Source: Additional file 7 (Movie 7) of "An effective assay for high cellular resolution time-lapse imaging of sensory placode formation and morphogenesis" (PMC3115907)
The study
The authors culture transverse slices of chick embryo head in collagen and film them to study how ectodermal placodes, patches of surface ectoderm, give rise to sensory neurons of the cranial ganglia.

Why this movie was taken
It follows trigeminal ophthalmic placode cells live; earlier work relied on fixed tissue. The ectoderm was electroporated in ovo, without other treatment, so labelled cells are ectoderm or ectoderm-derived. Green is membrane GFP (cell shape and processes); red is nuclear H2B-RFP; overlap looks yellow. Labelling is not placode-specific within the ectoderm, but labelled cells in the mesenchyme are of placodal origin. Single merged panel; labels in the first frame: ecto, ectoderm; mes, mesenchyme; g, ganglionic anlage (forming ganglion). Widefield fluorescence, 20× objective, 45 µm z-stack every 3 min for 336 min. Stages 14-15 were preferred for such filming; this slice's exact stage and a scale bar are not given.

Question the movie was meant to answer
How do labelled cells in the ectoderm, mesenchyme and ganglionic anlage move and change shape over time, and how do they relate to one another?

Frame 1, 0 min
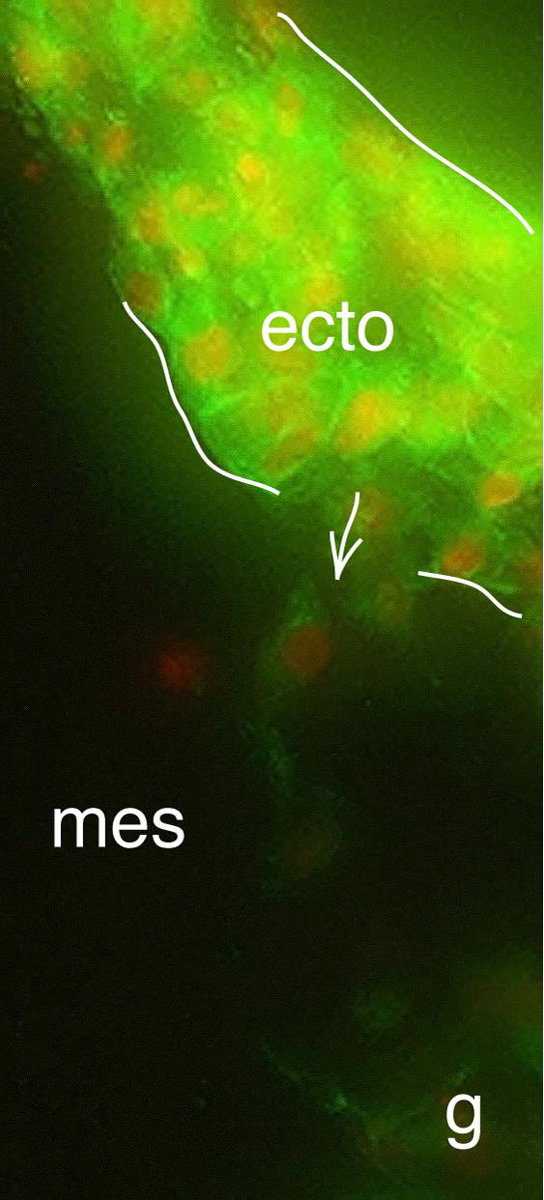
The ophthalmic trigeminal placode is a patch of thickened head ectoderm that makes sensory neurons. In chick, its cells are known to become neuronal while still in the epithelium, leave through breaks in the basal lamina, and migrate through mesenchyme to the ganglion, where they join neural crest cells. Fixed tissue suggests this route but cannot show how individual cells travel it. Here membrane GFP reports cell shape and processes and H2B-RFP reports nuclear position, so departure, migration and contact can be followed directly.

At the start, the ectoderm is thick and densely labelled, with nuclei at many depths, as expected of a pseudostratified epithelium, though the z-stack also overlays cells. Its basal border is drawn with a gap, and labelled cells lie in and just beneath it, consistent with an exit site already in use. In the mesenchyme, a few placode-derived cells form a loose file from this gap toward the ganglionic anlage. One has a clear nucleus and faint membrane extending deeper toward the next cell, so they may be in contact. Fine processes near the anlage suggest earlier leavers have already arrived. Unlabelled mesenchyme and crest probably fill the dark space. A single frame cannot show who is moving.

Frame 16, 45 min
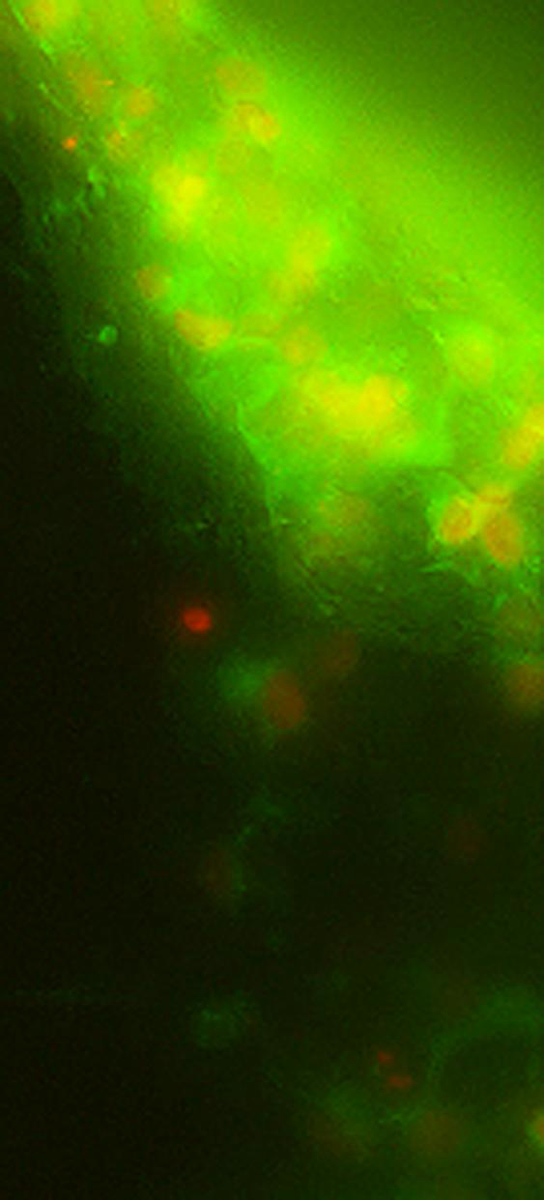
The placode-derived cells are migrating individually along the route, with contacts that change. The cell just below the gap moves its nucleus roughly one nuclear diameter deeper, mostly between 12 and 24 min. Its membrane at first trails toward the ectoderm, then draws up beside the nucleus, which suggests a nuclear advance followed by rear retraction, probably driven by actomyosin. A second cell follows from the gap, so the file is still being supplied.

The leading process touches or overlaps the next cell at first, pulls back with a branched tip by 12-18 min, meets it again at about 30-42 min, then becomes patchy. Any contact is therefore made and broken, though focus could hide a fine link. The two deeper cells move mainly sideways; the deepest extends a long, thin process and outpaces its neighbours. The ectoderm shifts less than half a nuclear diameter, away from the mesenchyme, and anlage nuclei only about as much sideways, so slice drift does not explain these movements. These cells are not heading straight for the ganglion; they may be exploring local cues.

Beside the route, a compact, intense H2B body about half the usual nuclear width, with no clear membrane, shifts back toward the ectoderm. It could be condensed chromatin carried by an unlabelled cell. At the gap, an ectodermal cell extends and shortens a basal process without leaving.

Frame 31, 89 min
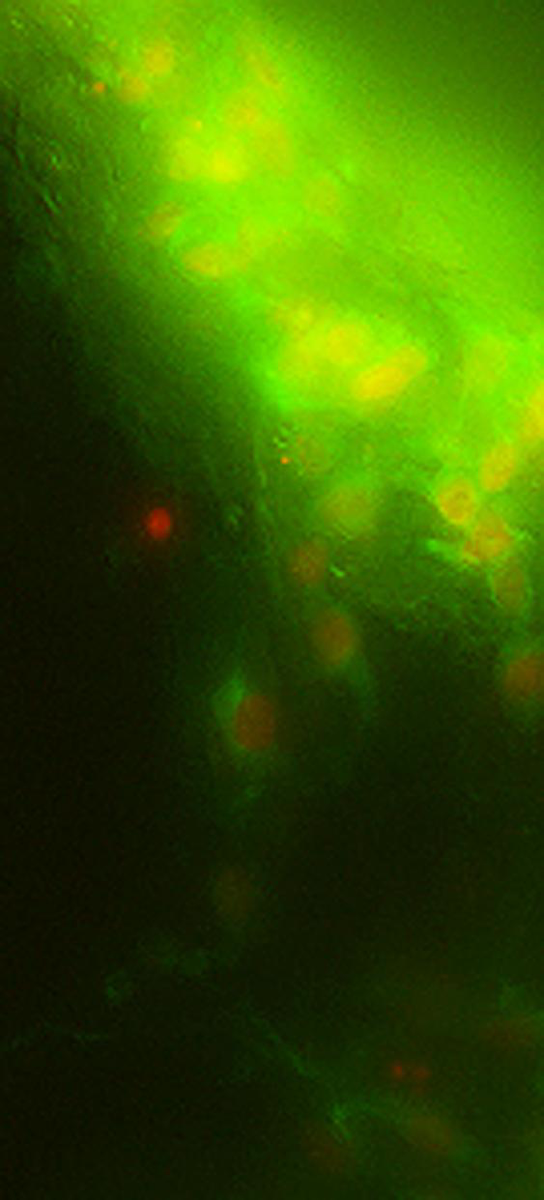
The exit site is still supplying cells, and the emigrants move in steps rather than gliding. A third nucleus slips down through the gap between about 48 and 65 min and comes to lie over the second, where the two are no longer separable. A fourth then descends about one nuclear diameter, mostly between 62 and 74 min, and stalls just behind them. The second cell barely advances its nucleus, but by 74 min membrane from this overlapping pair extends deeper. This fits process first, nucleus later, although no matching nuclear step has been seen. The lead nucleus shifts by less than one diameter, partly sideways, and by 89 min its membrane tapers toward the ectoderm.

The ectoderm is also moving: its nuclei shift nearly one diameter away from the mesenchyme, perhaps by tissue remodelling or local slice deformation, while the basal edge beside the gap holds its place. Thin membrane strands now line the gap.

Near the anlage, a cell extends a branch toward the incoming file between 59 and 83 min, its tip coming close to the deep cell; by 89 min the tip has withdrawn or faded, so contact is unproven. The deepest membrane patch stretches into a long, beaded process. No nucleus is clear there, and by 89 min it reaches back to just ahead of the deep nucleus, so it may be that cell's leading process.

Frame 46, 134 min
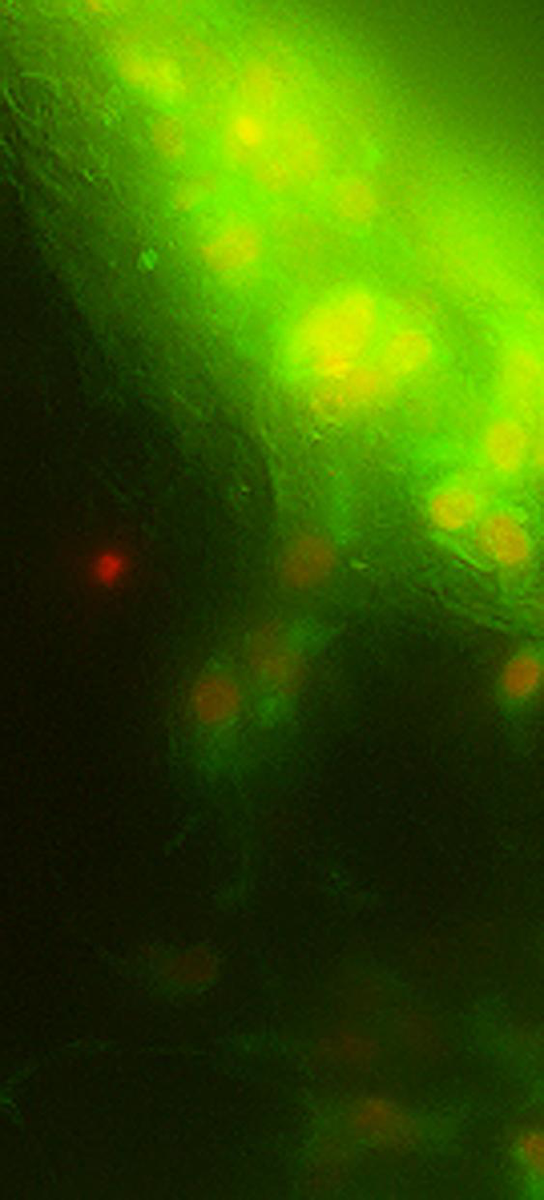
The migrating cells are steering, with processes and nuclei moving at different times. The overlapping emigrants below the gap keep a deep process until about 110 min, then shorten it. From 110-116 min two nuclei separate from what had looked like one, most likely cells that had lain over each other, since no mitotic figure is seen. By 119 min their membrane flares sideways, and both nuclei shift toward the lead cell rather than down the old process. By 134 min the three cells lie close together, consistent with contact-guided migration, though their membranes overlap too much to prove adhesion.

The lead nucleus drifts sideways and slightly back, while its cell sends fine processes deeper from about 101 min. By 134 min one reaches about four nuclear diameters beyond the nucleus, probably probing the mesenchyme.

The deep nucleus advances nearly two diameters, mostly between 95 and 116 min, into the membrane patch previously ahead of it. That patch was therefore probably its leading process, which supports process first, nucleus later. A separate thin process running sideways from the anlage persists; it could be a neurite or another leading process.

A further nucleus still sits below the gap, with membrane reaching back into the ectoderm. It moves sideways and slightly back without leaving, so no new departure is clear.

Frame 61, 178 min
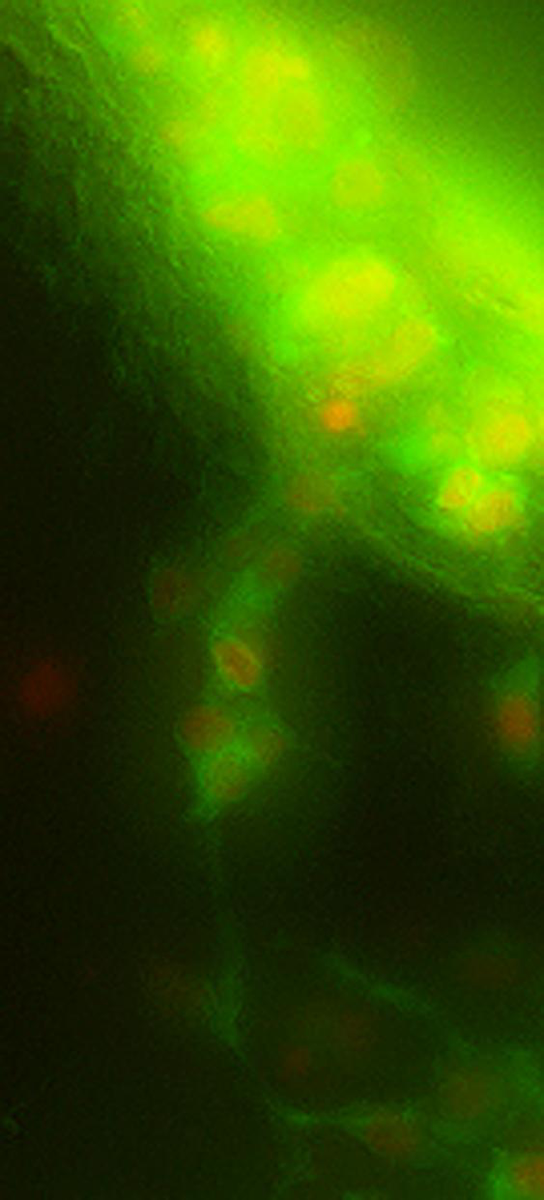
The emigrants are gathering into a short chain, and cells from both ends build an apparent link to the ganglionic anlage. The nucleus waiting below the gap at 134 min belongs to a departing cell. It first shifts sideways under the gap while its membrane extends deeper, then advances nearly two nuclear diameters, mostly after 164 min, and reaches the three leading cells. Process again precedes nucleus, which elongates by 178 min, as if pulled or squeezed forward. Fainter nuclei line up behind it, and another appears beside the chain, so the exit site is still supplying cells.

A process from the leading cells grows about two nuclear diameters deeper between 134 and 149 min. Over the same time an anlage-side nucleus travels about two and a half diameters along its own thin process, so that process was its leading process. The two overlap from about 149 min, and membrane runs on into the anlage. The deep emigrant instead slides further sideways and blurs, with a membrane strand toward the anlage-side cell. The link could guide followers, but overlap cannot prove contact.

Near the gap, a small, intense nucleus separates from an overlapping bright cluster in the ectoderm. Condensing chromatin, a dying cell and a dividing cell all remain possible.

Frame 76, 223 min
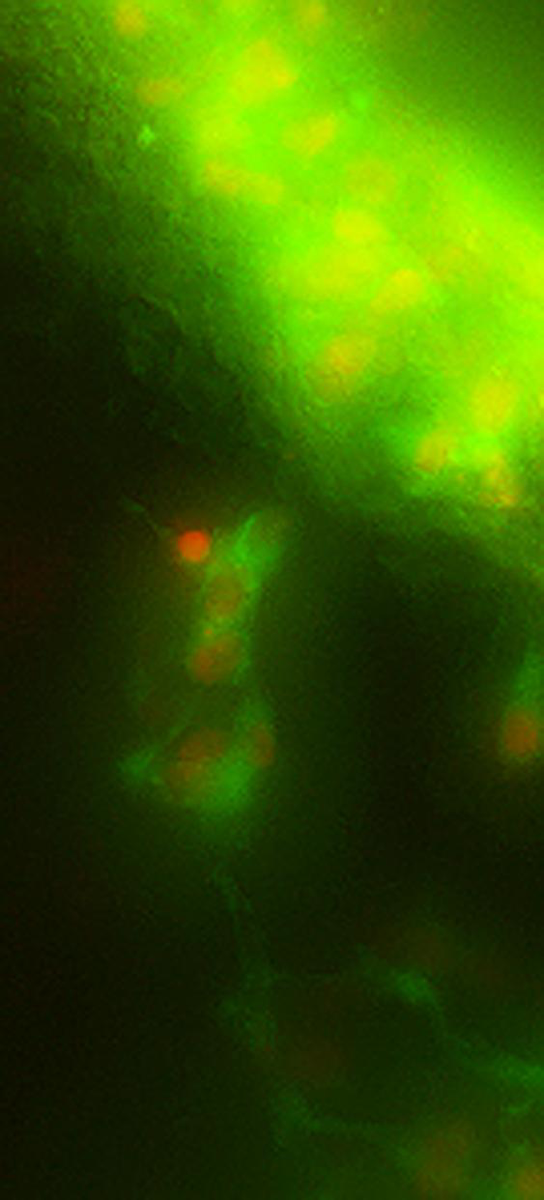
At least two more cells leave the placode, and the chain compacts because its front stalls. The faint nucleus in the gap descends first; by 202 min its cell has separated visibly from the ectoderm, and it then follows the chain with membrane still pointing back. The small, intense nucleus travels about four ordinary nuclear diameters, mostly between 184 and 214 min, elongating slightly near the exit and ending rounder beside that cell. Beside the gap, the ectoderm's basal edge meanwhile recedes by about one nuclear diameter, so part of the separation is tissue movement, but the nuclei also advance on their own.

The intense nucleus has not split, which weakens a division reading. The authors' nuclear-channel film of this slice marks it as a placodal cell. Its width, about 60% of the lead nucleus, and steady intensity could still mean condensed chromatin, and little membrane surrounds it apart from a fine nearby process, so it could be migrating weakly labelled or carried as debris.

Ahead, the elongated nucleus barely advances, while the front cells rearrange and protrude sideways from about 205 min, probably exploring. The long process toward the anlage persists but is patchy at 196 and 223 min, so a continuous link is uncertain. With no clear follower in the gap, supply may be pausing.

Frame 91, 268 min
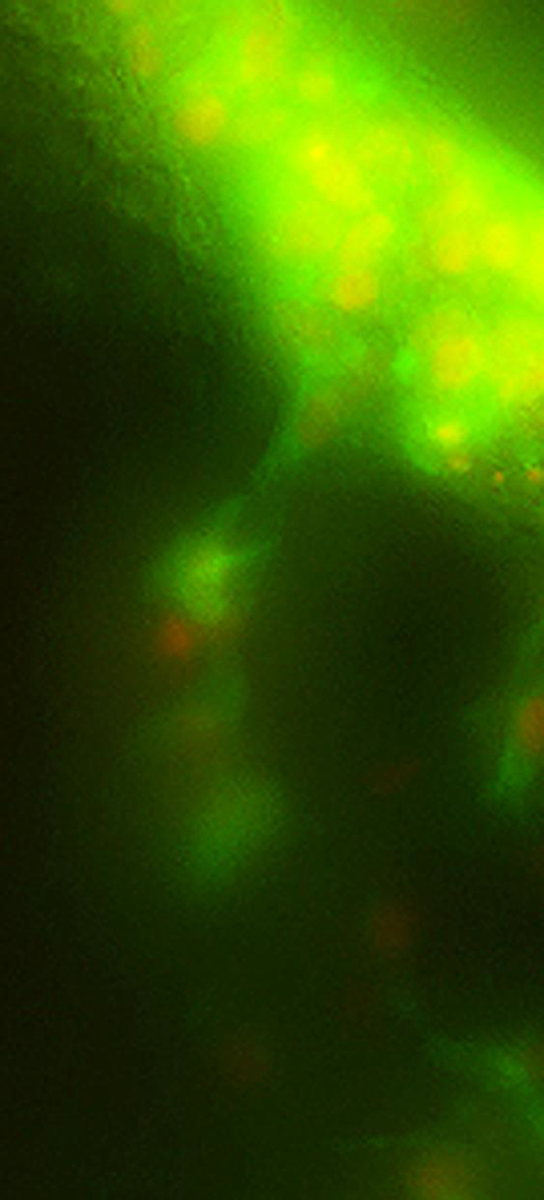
The placode is preparing to feed the chain again, so the pause I suggested at 223 min was brief. From about 253 min, an ectodermal cell sends a tapering process out through the exit site, while the last emigrant points membrane back toward it. By 262 min the two overlap to form a thin bridge, and a nucleus occupies its ectodermal base. This again fits process first, nucleus later: the nucleus probably descended from within the epithelium but has not left. The new process may be following the emigrant's trailing membrane, although contact is unproven. Beside the exit, the ectoderm's basal edge recedes from the chain by nearly one nuclear diameter, but mostly before 247 min. It holds nearly still while the bridge forms, so the bridge probably grows by active extension more than by passive stretch.

The rear of the chain holds more cells than its outline suggests: by about 235 min a fainter nucleus shows in the trailing membrane behind the last distinct one. The small, intense nucleus moves deeper alongside without splitting. It dims after 253 min as the front cells blur, so focal drift could explain this and the loss of the long process toward the anlage. Elsewhere in the mesenchyme, a separate placode-derived cell extends membrane deeper while its nucleus barely moves.

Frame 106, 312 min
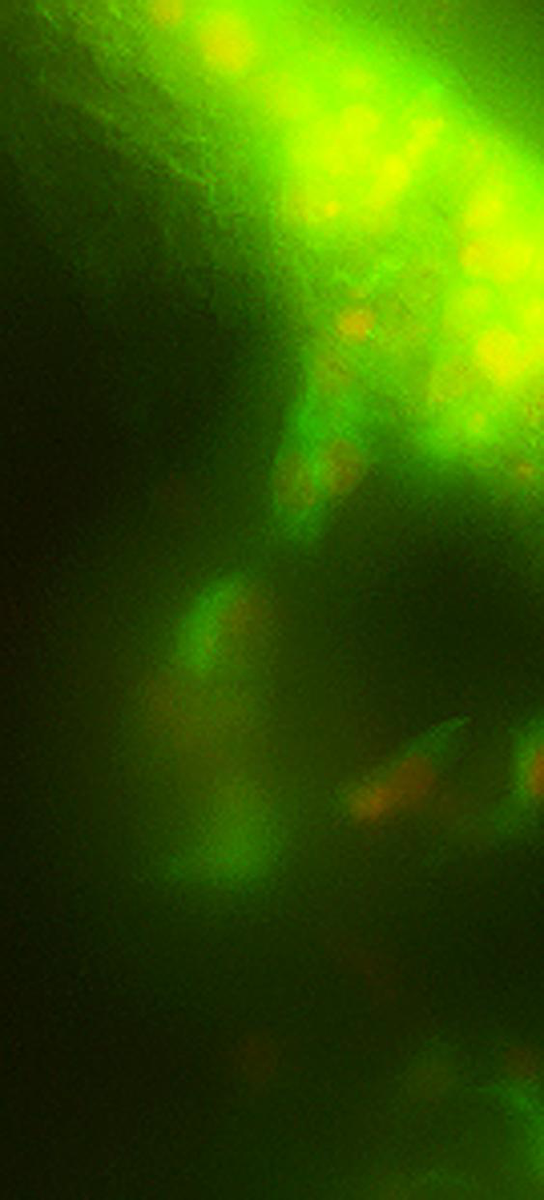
The placode is feeding out cells again, now two abreast. The nucleus at the base of the bridge enters it, mostly before 282 min, then nearly stalls, so the bridge was an active leading process. A second nucleus descends through the exit site and lies beside the first by 312 min; both cells still join the ectoderm through a broad neck. Meanwhile, the last emigrant draws in its trailing membrane, and by about 285-291 min the new process no longer visibly overlaps it and then shortens. Any contact was therefore temporary, and the followers must now advance without that link or remake it.

Another placode-derived cell enters from beyond the resident mesenchymal cell and passes it. A companion film of this slice shows it leaving the ectoderm through a different gap. Its process appears first, at about 271-277 min, and its H2B signal follows at about 280-282 min. That signal has two parts, a compact, intense body in front of a paler, elongated nucleus, which could be condensed chromatin carried along, or two overlapping cells. The process reaches toward the chain while the nuclei slow at 294-303 min. By 312 min both parts have surged nearly two ordinary nuclear diameters, the process is largely gone and a tail trails behind, suggesting rear actomyosin contraction. The chain itself advances little, though blur hides its front cells.

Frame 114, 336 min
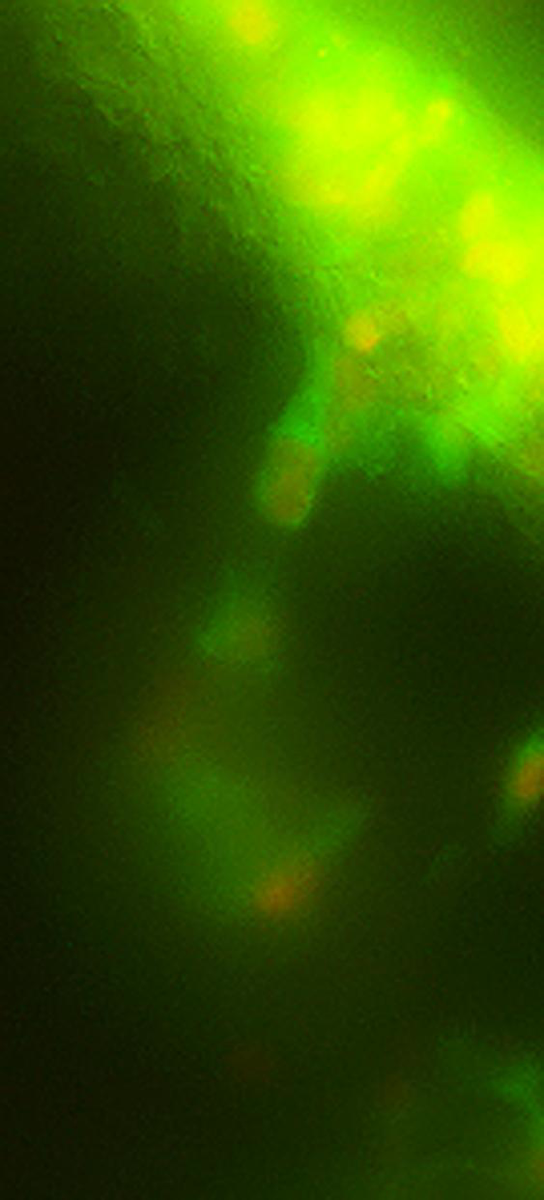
A second source of recruits is now joining the chain: the newcomer from the other exit crosses the mesenchyme by about three ordinary nuclear diameters in 24 min and reaches the blurred membrane at the chain's front. Its compact H2B body and paler nucleus lead, and a tapered tail follows throughout, so the surge seen at 312 min has become sustained translocation, consistent with continued rear contraction and front traction. No clear leading process shows, although it could be hidden in the blur. The overlap suggests contact, but widefield depth cannot prove it.

At the exit site, the two nuclei move from side by side into tandem within one compact, round-fronted body, still separable at 333 min and overlapping at 336 min. One cell probably slid behind or over the other; fusion is not implied. The neck narrows to a slim strand, as if detachment is approaching, but these cells advance little and do not visibly remake their link to the last emigrant. Another nucleus sits at the ectodermal base of the strand, a possible next recruit.

The film ends with the placode still feeding cells out in steps, their contacts forming and breaking, and final entry into the ganglion unresolved.

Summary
The ophthalmic placode releases cells in steps through a persistent basal exit site, and the emigrants join a loose file toward the forming ganglion. At 0 min a few labelled cells already lie between the two. Through 45-89 min two further nuclei descend through the gap, then pause. Membrane often extends first and the nucleus follows, clearest in the deep cell at 95-116 min and the departing cell at 164-178 min, probably through actomyosin pulling or squeezing. Between 134 and 149 min a process from the leading cells and a cell from the anlage side approach each other and overlap, so the apparent link is built from both ends. By 178 min the emigrants form a short chain, and at least two more nuclei join by 223 min while the front stalls. From 253 min a new ectodermal process forms a temporary bridge to the last emigrant, lost by about 285-291 min; two nuclei follow into the neck and lie in tandem in one body hanging from a strand at 336 min. A cell from another exit enters at about 280 min and reaches the chain's front by 336 min. Upper ectodermal nuclei shift about four nuclear diameters away from the mesenchyme over the film, and the basal edge beside the exit recedes about two, mostly between 178 and 247 min, so some separation is tissue deformation.

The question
The movie answers this partly. It clearly shows ectodermal cells entering the mesenchyme one after another, reshaping as they go: processes extend and retract, nuclei elongate, and tails trail behind (89, 178, 268 and 336 min). It also shows that their spatial relations change, from spaced cells at 89 min to a compact chain at 178 min, with a bridge present at 268 min and gone by 312 min. Links to the anlage are only suggested: the long process at 178 min looks continuous, but it is patchy at other times and widefield overlap cannot prove contact. No cell is followed from ectoderm into the ganglion, and blur hides the chain's front later, so final entry is unresolved.

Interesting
First, process extension often precedes nuclear movement. This could mean a two-stroke migration cycle like that of other migrating neurons, which alternate leading-process extension with movement of the cell body [PMC7290000-series reviews aside, see PMC7490296]. I am moderately confident, since some cells advanced without a visible leading process. Imaging myosin and centrosomes, with acute blebbistatin treatment, would test it.

Second, compact, intense H2B bodies move through the tissue. One leaves the ectoderm at 184-214 min and accompanies the rear emigrant without splitting; another, with no clear membrane, shifts back toward the ectoderm at 27-62 min, against the migrants; a third leads the late newcomer. They may be condensed chromatin carried by other cells, or weakly labelled migrants; the authors mark the first as a placodal cell. Their movement is clear; their identity is not. A live caspase reporter and later staining for cleaved caspase-3 and neuronal markers would distinguish these.

Third, the newcomer, which a companion film shows leaving through a different gap, reaches the chain's front by 336 min, suggesting that emigrants from separate exits converge, perhaps through attraction or shared neural crest corridors [PMC9953625]. The approach is clear, but contact and cause are uncertain. Confocal imaging with differently labelled crest, plus crest ablation, would test this.

